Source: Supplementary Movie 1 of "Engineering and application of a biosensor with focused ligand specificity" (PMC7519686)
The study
The authors work on LysG, a transcriptional regulator of the bacterium Corynebacterium glutamicum that detects the basic amino acids L-lysine, L-histidine and L-arginine. They compare biosensor plasmids carrying normal LysG (pSenLys) or the engineered variant LysG-A219L (pSenHis).

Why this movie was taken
It belongs to a set of single-cell cultivations of both sensor strains. The title card reads C. glutamicum ATCC 13032 ΔlysEG pSenHis; the chromosomal lysE and lysG genes are deleted. Cells grow as a monolayer in a microfluidic chamber (50 × 50 µm, about 1 µm high) supplied with fresh medium. After a first growth phase in CGXII medium with glucose, dipeptide-treated cultures in this set were switched to medium with 3 mM of a dipeptide (L-His-L-Ala, L-Lys-L-Ala, L-Arg-L-Ala or L-Ala-L-Ala); others received none. Which condition this file shows is not certain. Phase contrast shows the cells; the fluorescence signal is EYFP, the sensor's reporter (probably overlaid in yellow). The paper gives one image every 10 min; the printed clock ends at 38.2 h. Scale bar 10 µm.

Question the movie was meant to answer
How do individual cells with this sensor grow, and does their EYFP fluorescence change over time, in which cells and how uniformly?

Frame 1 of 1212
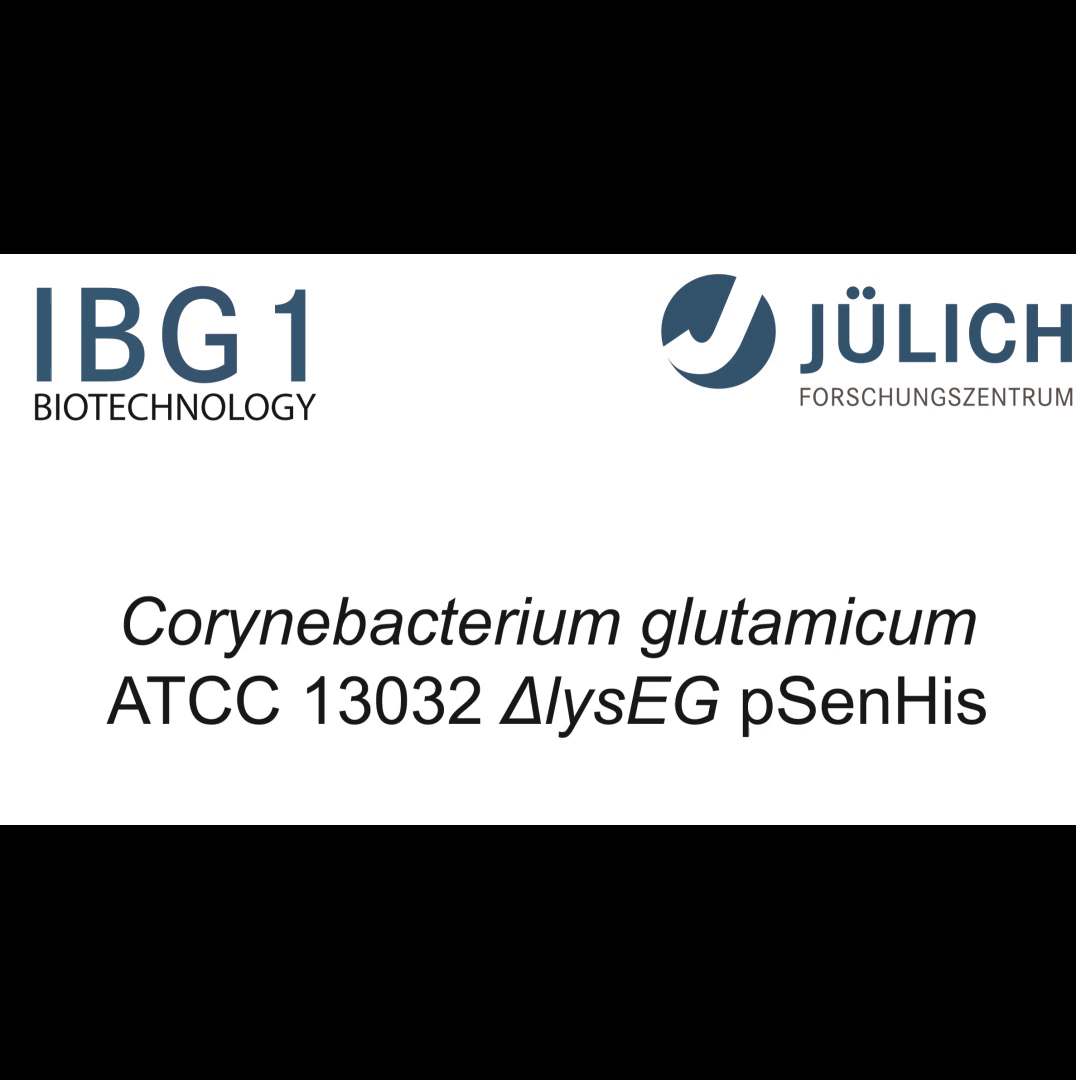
In these *Corynebacterium glutamicum* cells, the plasmid-borne regulator LysG-A219L should turn the internal level of basic amino acids into EYFP. From other work, LysG is a LysR-type regulator that, when it binds lysine, arginine or histidine, activates the promoter of *lysE*, which encodes an exporter of lysine and arginine. In the sensor plasmid that promoter drives *eyfp* instead. Deleting chromosomal *lysG* leaves the engineered variant as the only LysG in the cell, and deleting *lysE* closes a main exit for lysine and arginine. If a dipeptide is supplied, cells typically import it and peptidases split it, raising the free amino acid inside; the name pSenHis suggests a variant tuned toward histidine, but this file's condition is unknown.

The rods elongate at their poles and divide by a sudden snap, often leaving daughters in a V. EYFP is generally stable, so a cell's brightness will reflect synthesis balanced against dilution by growth, and will lag behind promoter activity. The movie can therefore test whether sister cells, sharing medium and genotype, report alike.

No cells are shown yet: the opening card only names the strain, ΔlysEG pSenHis, so starting cell number, growth and baseline EYFP remain unknown.

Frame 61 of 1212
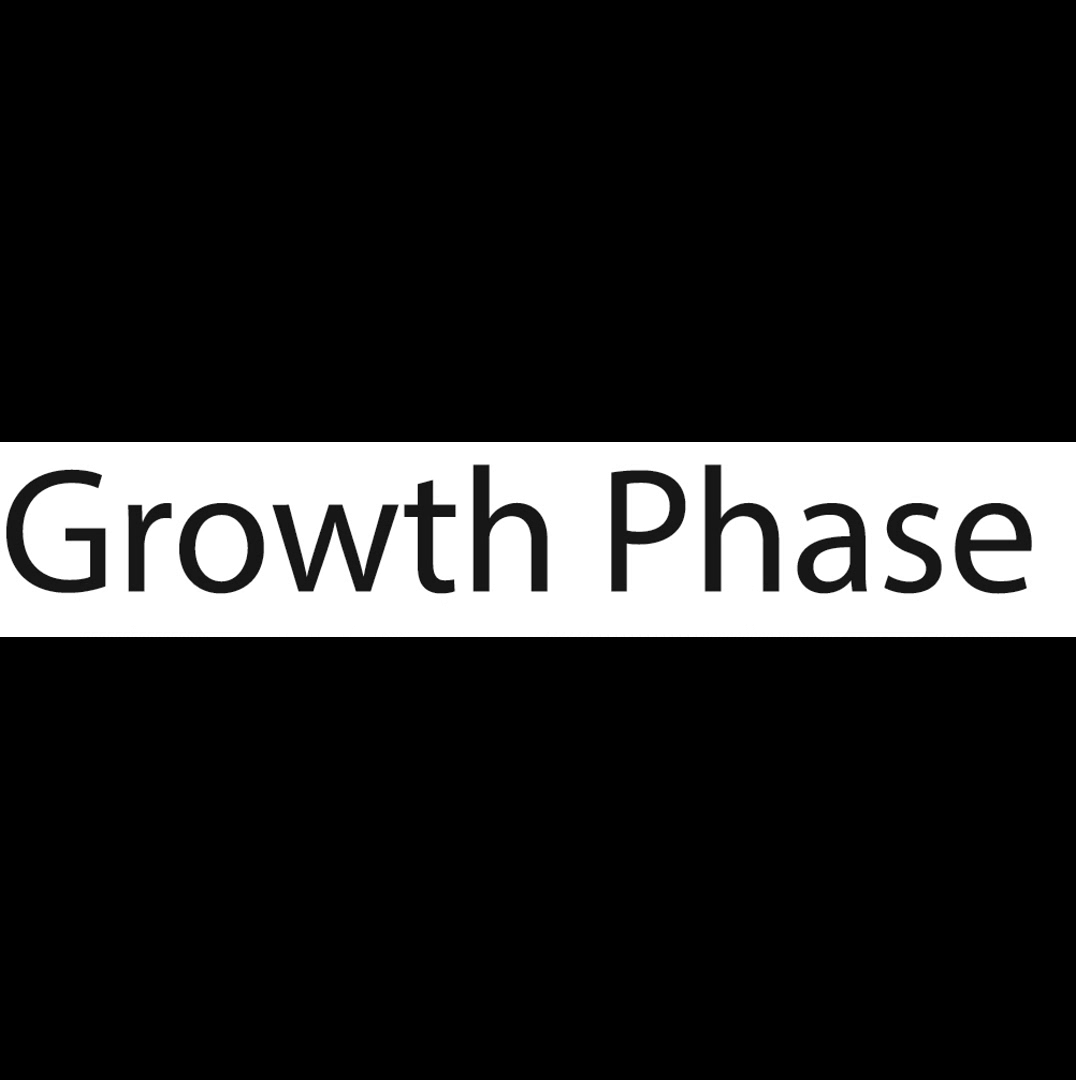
The cells are about to be followed through the growth phase, which in this set means CGXII medium with glucose and no dipeptide; the card announces it, but no cells are shown yet, so nothing can be said about their growth or EYFP. In this phase the bacteria have to make their own lysine, arginine and histidine, and they draw on these pools for protein synthesis, with lysine's precursor diaminopimelate also going into the wall. In wild-type cells feedback inhibition keeps such pools low, so LysG-A219L should probably sit mostly without its ligand and EYFP should stay near its baseline, further diluted as cells elongate and divide. A cell that is already bright here would instead point to leaky promoter activity, a raised internal amino acid pool, or EYFP carried over from the preculture. Naming a growth phase suggests a second phase will follow, though the card does not say which medium it brings.

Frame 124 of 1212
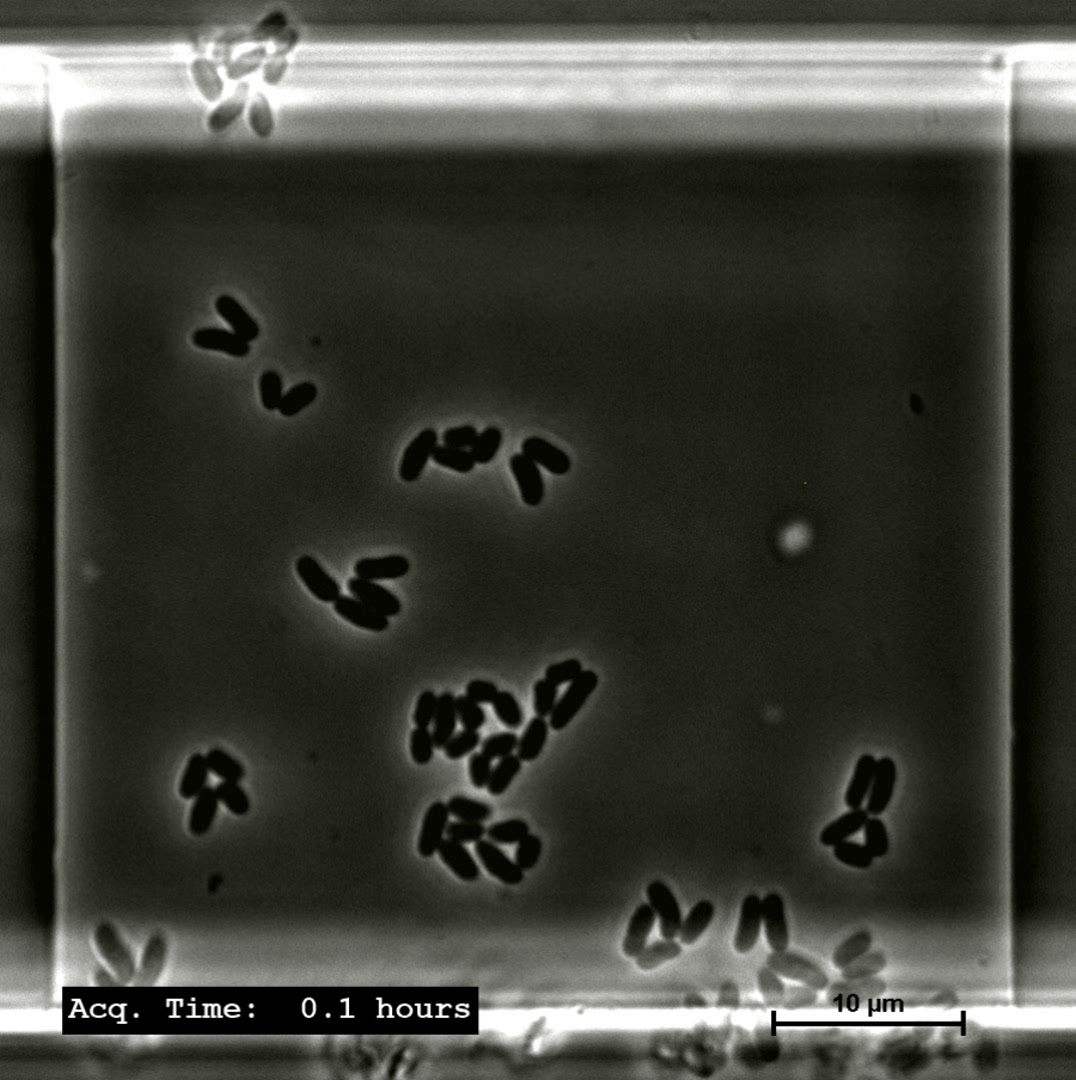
The cells enter the growth phase as about a dozen small groups rather than one founder, so the chamber will fill from several lineages. Many of the short rods, roughly 2–3 µm long, still touch at one end in V-shaped pairs, and larger groups fold into angular clusters. This is the signature of recent snapping divisions: in related actinobacteria the outer wall breaks on one side of the septum and the other side acts as a hinge. At 0.1 h these divisions must largely predate the recording, so growth rate cannot be judged yet.

No EYFP is evident in any cell, sisters included; the pale rims are phase-contrast halos. This fits LysG-A219L being mostly without ligand while the cells make their own amino acids, and argues against strong carryover from the preculture, though a weak baseline could lie below the display threshold. Cells by the chamber entrances look paler probably because of the edge optics.

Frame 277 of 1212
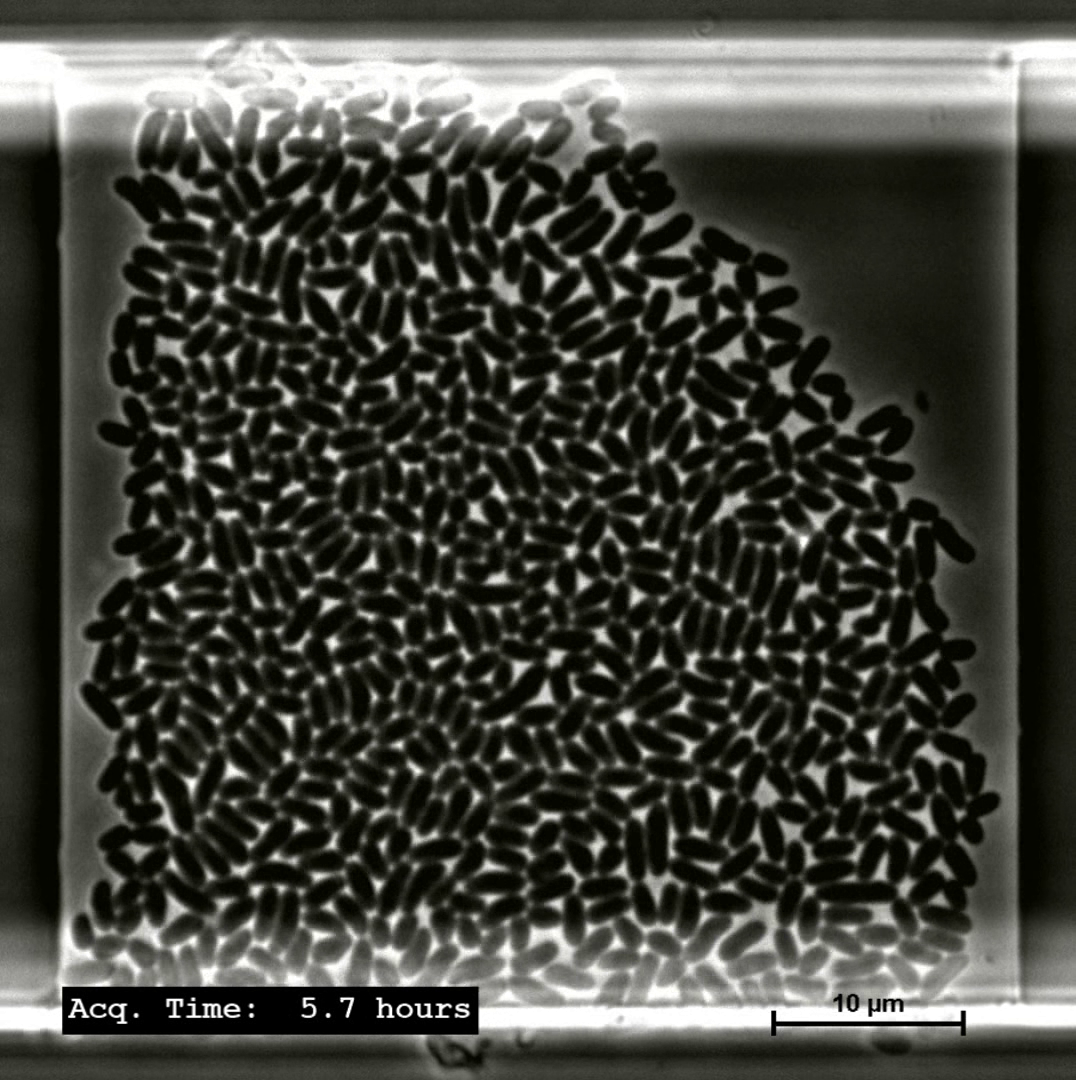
The cells have grown through near-exponential division, turning about a dozen groups (roughly 60 cells) into a monolayer of well over 600 by 5.7 h. That is somewhat more than three doublings; the area the colony covers doubles about every 1.6 h in the first 4 h, before cells begin to spill at the entrances. *C. glutamicum* in CGXII with glucose is reported to double in about 1.1 h in microlitre cultures and 1.7 h in bioreactors (PMC6123352), so losing *lysE* and *lysG* and carrying pSenHis probably costs these cells little here. The groups merged between about 1 and 4 h, and growth inside the sheet then pushed its edge outward, leaving little more than one corner open. Snapping keeps re-angling the daughters, so the rods pack in small, misaligned patches rather than long parallel files. The cells stay short and intact, with no sign of blocked division or lysis.

EYFP remains undetectable in every lineage, in the interior and at the edge alike. This growth would dilute any stable leftover EYFP about tenfold, so LysG-A219L is probably still mostly inactive, with internal basic amino acids kept low by synthesis matched to use.

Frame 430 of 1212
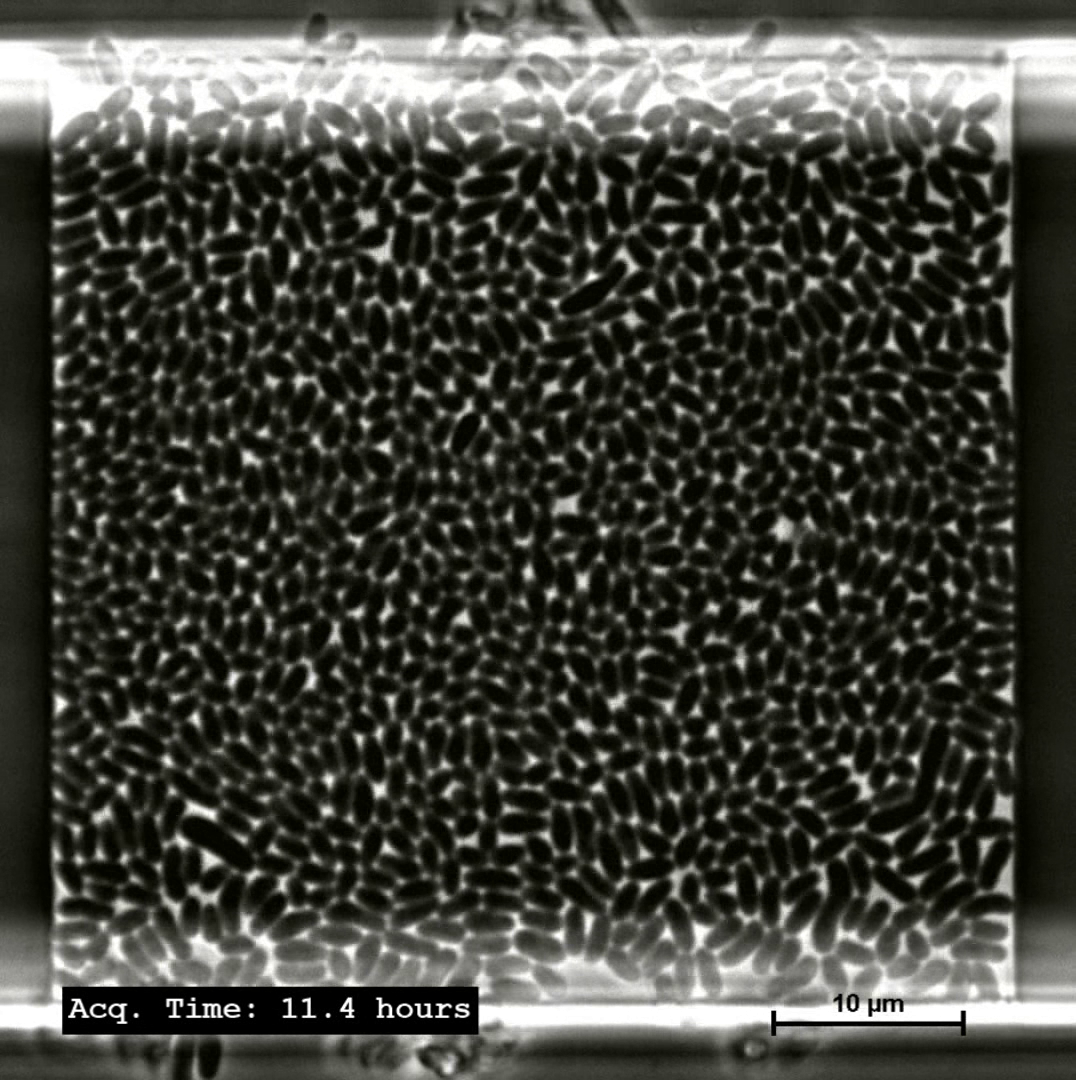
The population has gone from open expansion to confinement. The cells fill the last corner and side gaps by about 8-9 h, and after that new growth can only push cells out through the two medium entrances, where rods now spill out.

As the sheet closes, cells across the middle shrink to nearly round forms of about 1.5 µm, while those near both entrances remain 2-3 µm rods. This symmetry suggests a supply gradient: outer cells probably consume glucose or another nutrient as it diffuses in, so inner cells elongate less before dividing. *C. glutamicum* is known to shorten when growth slows. Crowding pressure or tilted cells could contribute.

A few cells are now 4 µm or longer, and one near an entrance seems to stay long for about 2 h, hinting at delayed division in rare individuals.

EYFP remains undetectable in short, normal and long cells, so neither crowding nor probable slower growth has visibly activated LysG-A219L. A switch to dipeptide cannot be inferred yet.

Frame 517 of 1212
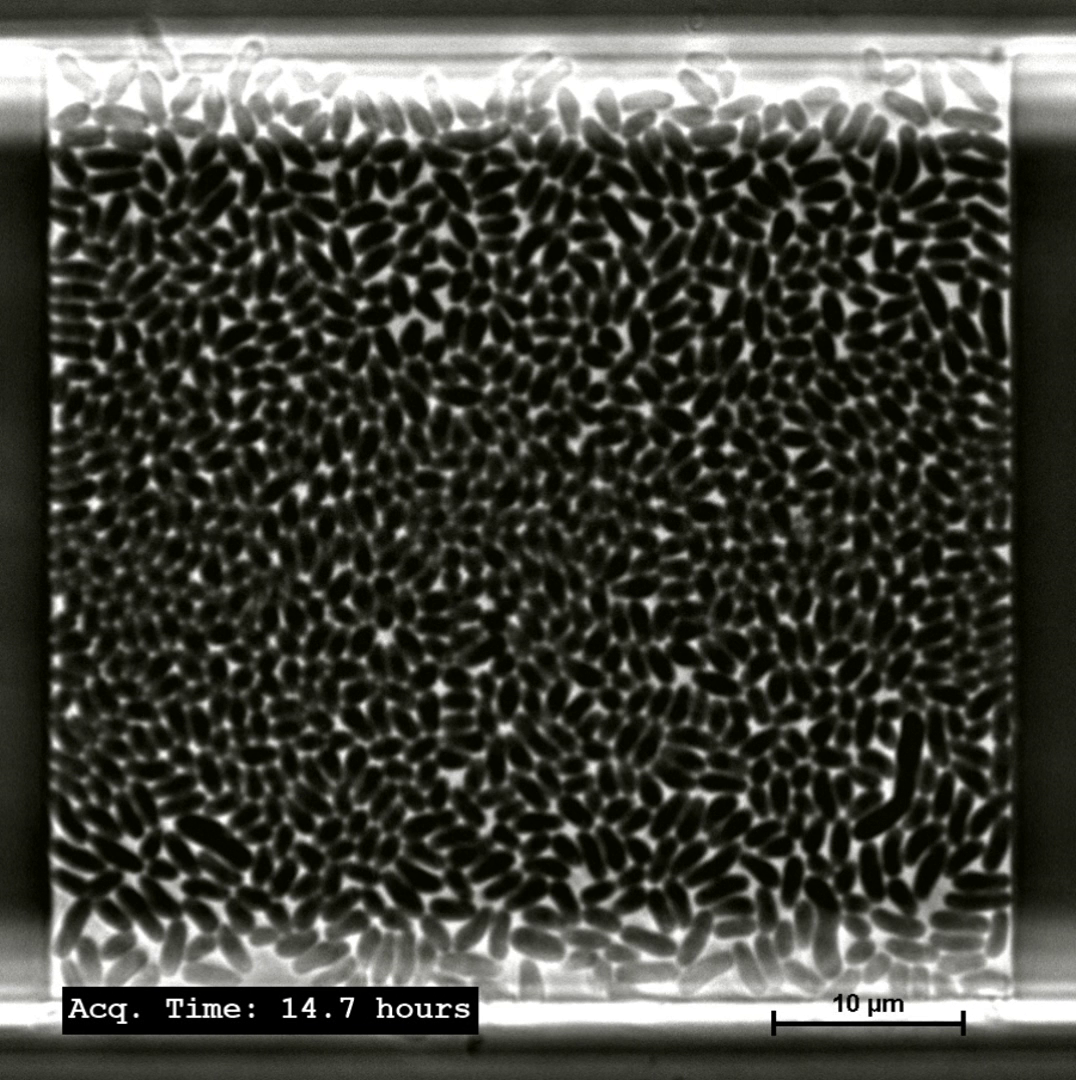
The population holds a steady state in which births in the packed sheet are balanced by cells leaving through both entrances. Neighbours keep rearranging and the rods at the openings are replaced, yet the chamber stays full. The central band of short, nearly round cells persists between longer rods, so the shape difference follows position in the sheet and again fits a nutrient gradient.

Two oversized cells near one entrance behave differently. A bent cell of about 7 µm and a straighter one of about 4 µm keep nearly the same length and place over 3.3 h, time for about two doublings at the earlier rate, while smaller neighbours change around them. That corrects my earlier reading: these look largely growth-arrested, rather than elongating with division merely delayed. They are also thicker, so they are probably wedged between floor and roof.

No cell, including these two, shows clear EYFP, so LysG-A219L still gives no visible sign of ligand.

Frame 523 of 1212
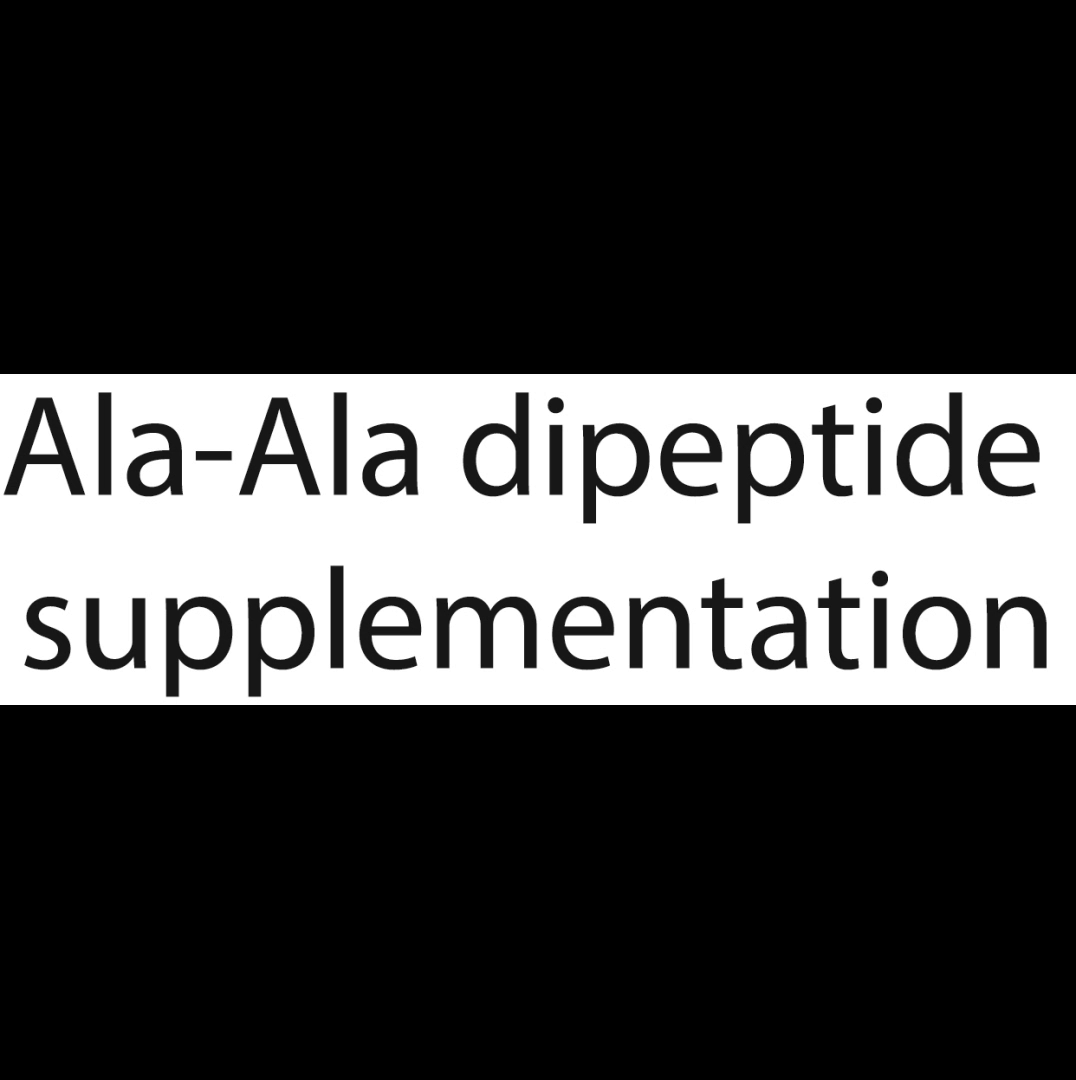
The cells are now to receive Ala-Ala, which settles the condition left open earlier: this culture is the dipeptide control, with no basic amino acid supplied. The card shows no cells, so no response can be judged yet; the last view, at 14.7 h, had a packed sheet without visible EYFP, and that is the baseline.

Cells typically import such a dipeptide and split it into two alanines, which can enter protein, be transaminated to pyruvate, or be racemized to D-alanine for the wall. Alanine lacks the basic side chain of LysG's known ligands, so LysG-A219L should probably stay inactive. The treatment thus keeps peptide uptake, hydrolysis and extra alanine but leaves out lysine, arginine and histidine.

A rise in EYFP would suggest a nonspecific effect, such as altered internal pools or slower dilution. If it depended on supply, it should start near the entrances; continued darkness would support ligand specificity.

